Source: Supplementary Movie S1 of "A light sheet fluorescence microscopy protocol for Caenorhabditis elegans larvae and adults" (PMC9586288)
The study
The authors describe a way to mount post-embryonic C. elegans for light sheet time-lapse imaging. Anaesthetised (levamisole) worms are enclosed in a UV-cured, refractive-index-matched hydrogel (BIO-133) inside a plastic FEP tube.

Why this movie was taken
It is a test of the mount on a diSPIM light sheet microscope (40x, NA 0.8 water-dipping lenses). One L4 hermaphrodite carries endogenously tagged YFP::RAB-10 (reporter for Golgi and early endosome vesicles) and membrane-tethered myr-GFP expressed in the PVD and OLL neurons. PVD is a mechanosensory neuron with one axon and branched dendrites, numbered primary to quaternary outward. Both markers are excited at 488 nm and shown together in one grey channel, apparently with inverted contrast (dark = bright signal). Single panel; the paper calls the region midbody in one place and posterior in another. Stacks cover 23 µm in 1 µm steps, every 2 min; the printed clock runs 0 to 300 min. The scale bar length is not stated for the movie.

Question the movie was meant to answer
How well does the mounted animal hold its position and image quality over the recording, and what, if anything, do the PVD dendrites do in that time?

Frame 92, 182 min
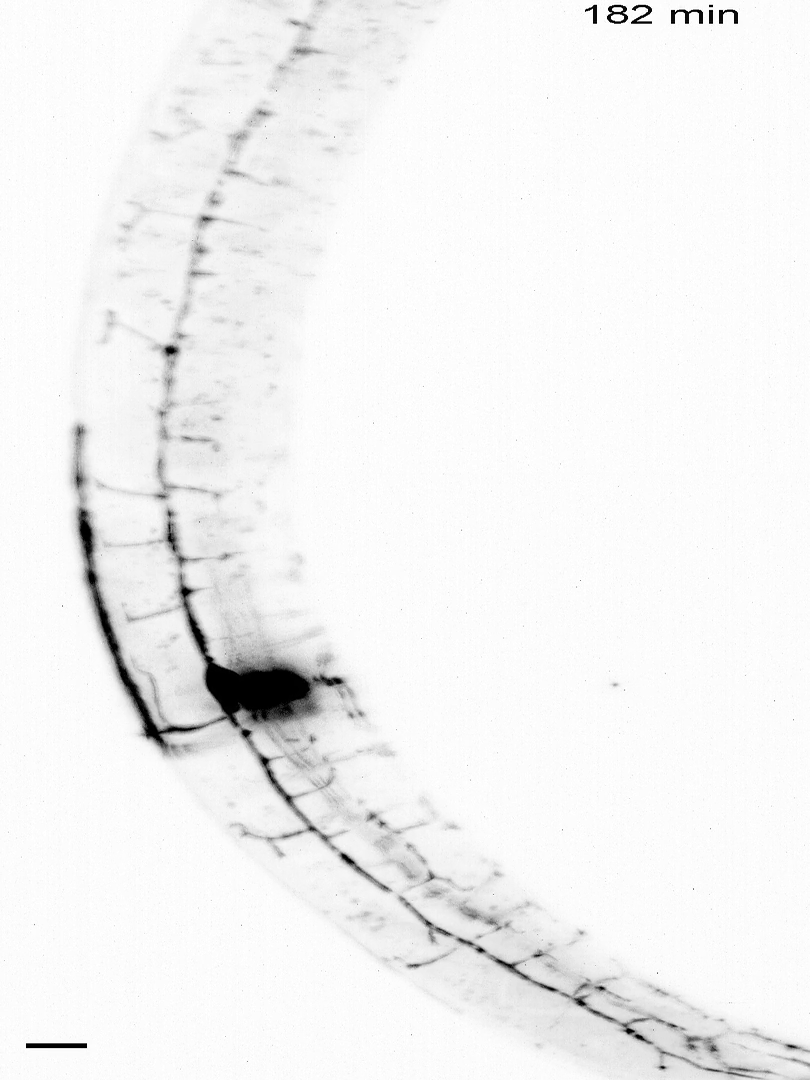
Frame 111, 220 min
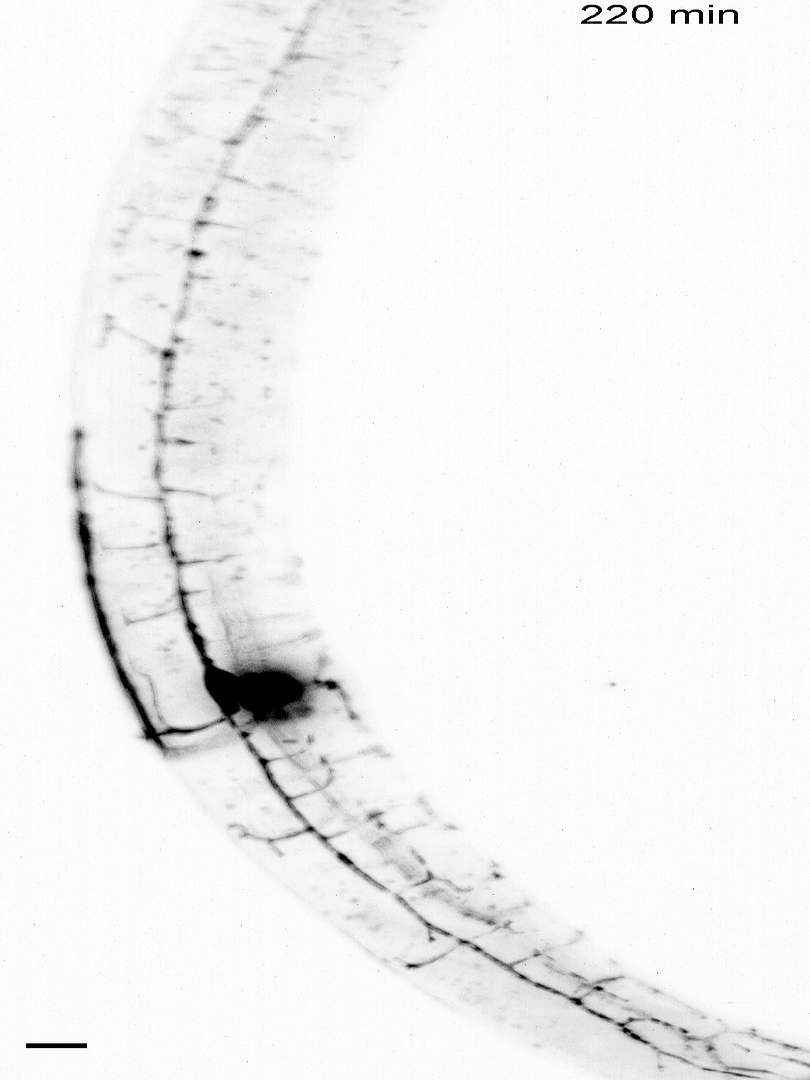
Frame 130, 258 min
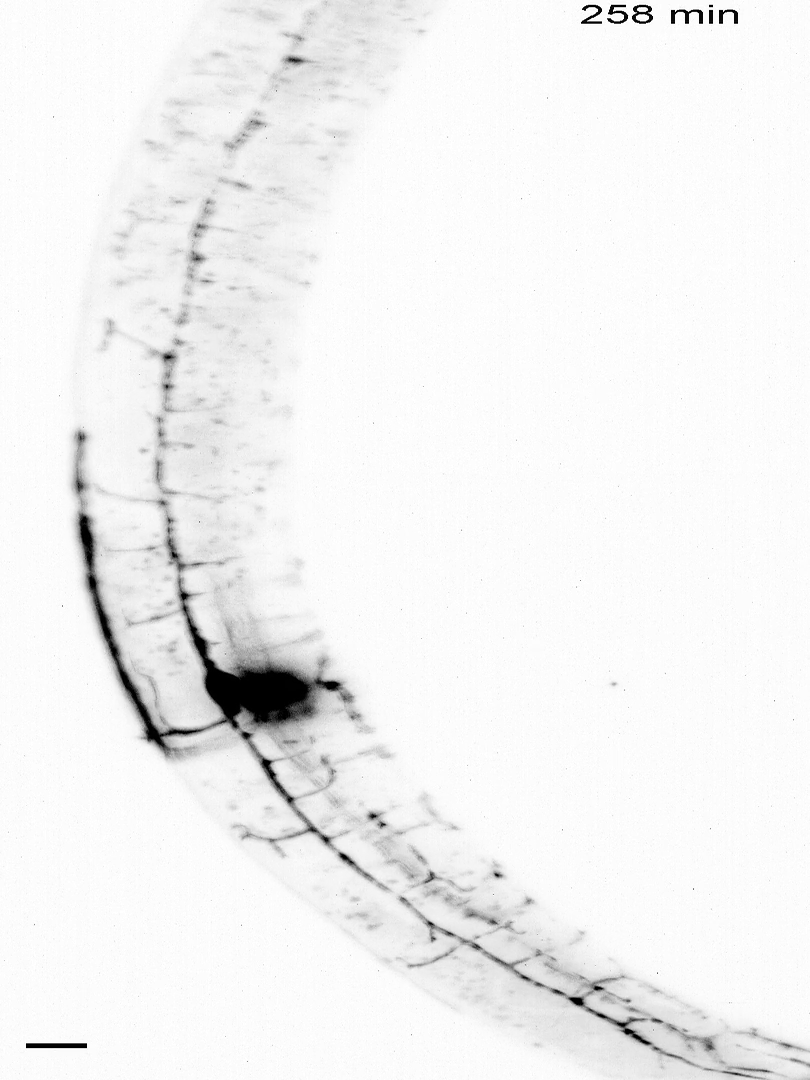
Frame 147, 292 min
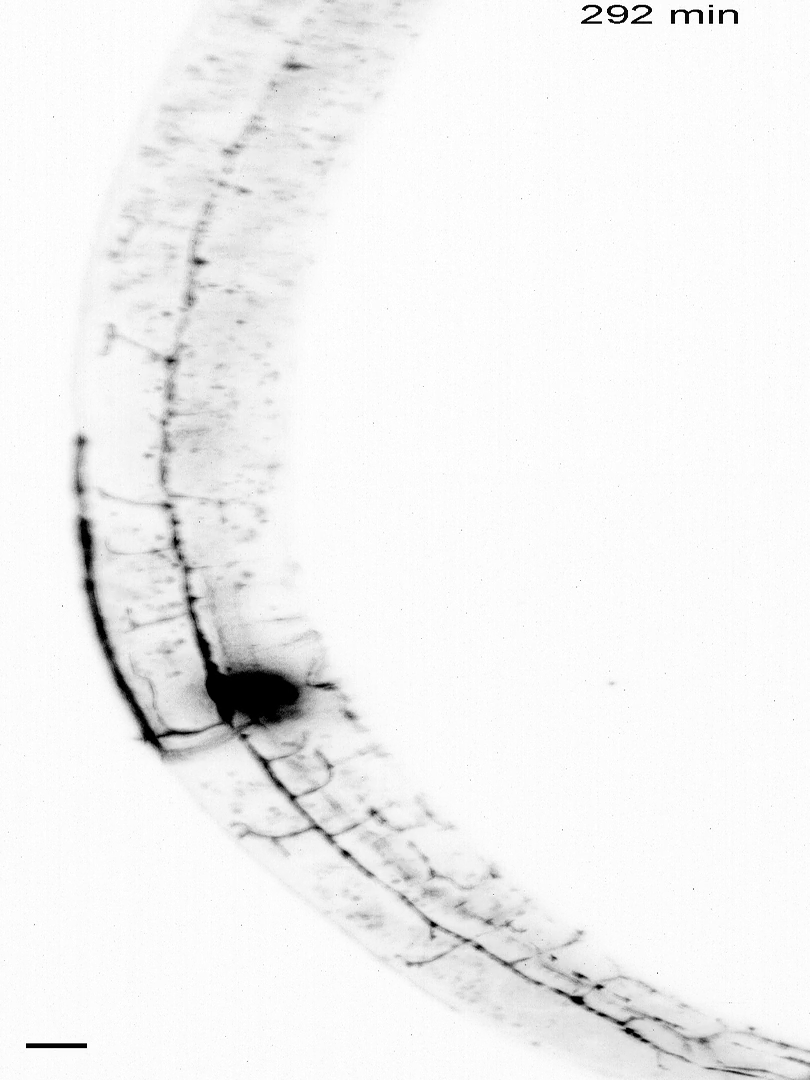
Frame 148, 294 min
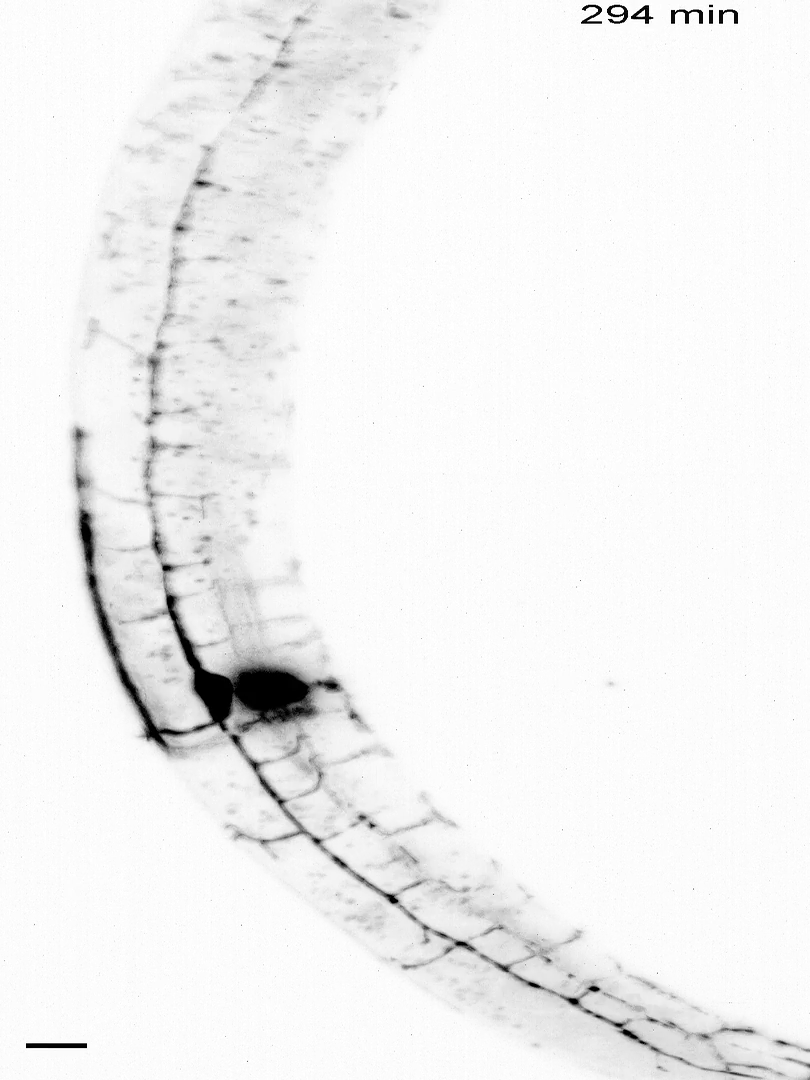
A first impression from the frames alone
Anterior secondaries fade in the same zone where puncta become distinct, while posterior branches persist. Seen: several anterior forked secondaries, continuous at 0 and 98 min, thin and break into spots by 220 to 300 min, while forks behind the soma keep their contrast. Nearby puncta look crisp in the same late frames, which weakens simple defocus of the whole region. Inference: local dendrite thinning or loss of membrane marker is possible, and some new puncta could be myr-GFP debris taken up by epidermis, although most lie off the branch tracks. Branches leaving the imaged depth, or rising background hiding thin branches, could look the same. The notes rate lost focus at least as likely; the crisp puncta are a reason to reopen that.

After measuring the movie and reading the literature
Front nerve branches fade; cause partly viewing depth
Seven fine branches of one worm touch neuron fade in front of its cell body over five hours; three of the seven come back for single frames when the worm shifts, so their fading is not loss, but the two fading ventral forks do not clearly come back and their cause cannot be told from this movie.

The test that would settle this, following each branch through single planes, cannot be done: only projections are available. The substitute, looking for faded branches in frames where the worm shifts, gives a mixed answer, and it narrows my first verdict.

PVD is a flat, branched neuron on a curved, moving body. Of three forked ventral secondaries ahead of the soma, two fade (23.7 to 9.2 and 19.7 to 12.5 grey levels above surroundings) and one hardly changes (20.9 to 18.0). Two of two posterior ventral branches persist. Five dorsal anterior branches or segments fade too. Fading begins in the first hour, not at 182 min, and one of three posterior branches traced drops out early, so the split is by branch rather than side of the soma.

Three of the seven faded anterior branches return for a single frame when the animal shifts. The farthest dorsal one scores 4.1, 18.0 and 4.0 at frames 32, 33 and 35. Another peaks at frame 33 (17.7, 38.8, 12.3). A third is 2.2, 27.9 and 7.8 at frames 147, 148 and 149 (seen). For these, earlier disappearance was not loss. The primary dendrite, broken late in the same zone, is nearly continuous in that last shifted frame.

Against a general depth explanation, only one of seven passes at frame 148, the sole late shifted frame, and none of the two fading ventral forks does. A1v rises only to 13.4 from about 9, and A3v is lower there (8.7) than in its neighbours. Their stalks fade while bases and outer prongs stay visible. For A1v the line itself dims (36.8 to 25.2). For A3v it hardly does (28.9 to 27.9) while the background rises, so masking may explain much of that fork. A3v is also still continuous at frame 147.

Debris is unlikely: spots rise in five of five regions counted, including where branches persist. Bleaching is excluded by the stable posterior.

Seen: fading, three dorsal returns, one primary return. Inferred: that depth or roll is the cause. Untested: any loss of membrane or marker. Nearest work opened reports little growth or retraction in PVD at the end of L4. Figure 2 shows the front arbor only at the start; Figures 1 and 3 do not show this experiment. None of four other movies tests it.

Verdict: viewing depth, focus and masking most likely explain the pattern (about 55% depth as main cause), firmly only for three dorsal branches. For the two ventral forks, cause cannot be told.

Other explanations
1. Real thinning, retraction or marker loss in the ventral forks A1v and A3v. For: absolute line level of A1v falls 36.8 to 25.2 with rising background; 0 of 2 return at frame 148; bases and prongs outlast stalks. Against: the primary beside them also weakens; A3v remains continuous at frame 147 and its late absolute level is close to the start (28.9 to 27.9); no directed tip retraction was seen. About 25% for at least one fork; not tested by any second marker.

2. Background and puncta masking. For: A3v absolute level is nearly unchanged while background rises 9.8 to 15.6; A1v background 8.8 to 16.6. So for A3v masking could explain much of the late contrast loss. Against: A1v absolute level falls, and early losses (A1d by frame 12) precede the puncta. About 20% as main cause for the forks.

3. Debris taken up by epidermis. Puncta rise in 5 of 5 regions including where branches persist; the reporter is at the endogenous rab-10 locus. Under 5%; no phagocytosis test exists here.

4. Bleaching or display scaling. 2 of 2 posterior ventral branches and the posterior primary are stable. Under 3%.

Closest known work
Nearest, opened in passages: PMC13246438, wild-type PVD adds and retracts branches in L3 but shows little growth or retraction at the end of L4. Same neuron; no regional or view-dependent fading in the passages read.
PMC8290545 (passages): myr-GFP PVD growth and retraction in L3. Same marker, earlier stage.
PMC6605669 (passages): tertiary dendrites extend and retract in bouts. Other branch order.
PMC4669152 (passages): rab-10 mutants lose posterior and gain distal anterior branches. Mutant and opposite direction.
PMC4578882 (passages): RAB-10 in PVD arborization.
PMC7339059 and PMC9524629: search abstracts only, not opened (immobilization stress; adult PVD degeneration in chdp-1).
What is left as new: at most an unexplained contrast loss in two ventral forks of one animal.

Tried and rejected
Automatic gap between the two bright cell bodies as a roll index: failed, visible gaps at frames 1, 24 and 33 scored as merged; its correlations were discarded. Spikes in automatic traces at shifted frames may be the tracker on other lines; replaced by hand traces. A1v at 148 scored 17.7 with the flared base included and 13.4 without it; neither passes. A2d_far at frame 33 (0.7) is not used: the branch is visible there by eye, so the line was misplaced. Decoys for A3d and A4d sometimes cross neighbouring branches (maxima up to 27), so their decoy test is weak except A4d at 148 (maximum 7.0). The A5d late rise is probably a punctum or neighbour. Puncta shape as a focus test: blobs are horizontally elongated in every region with enough of them, so crisp puncta say little about branch depth.

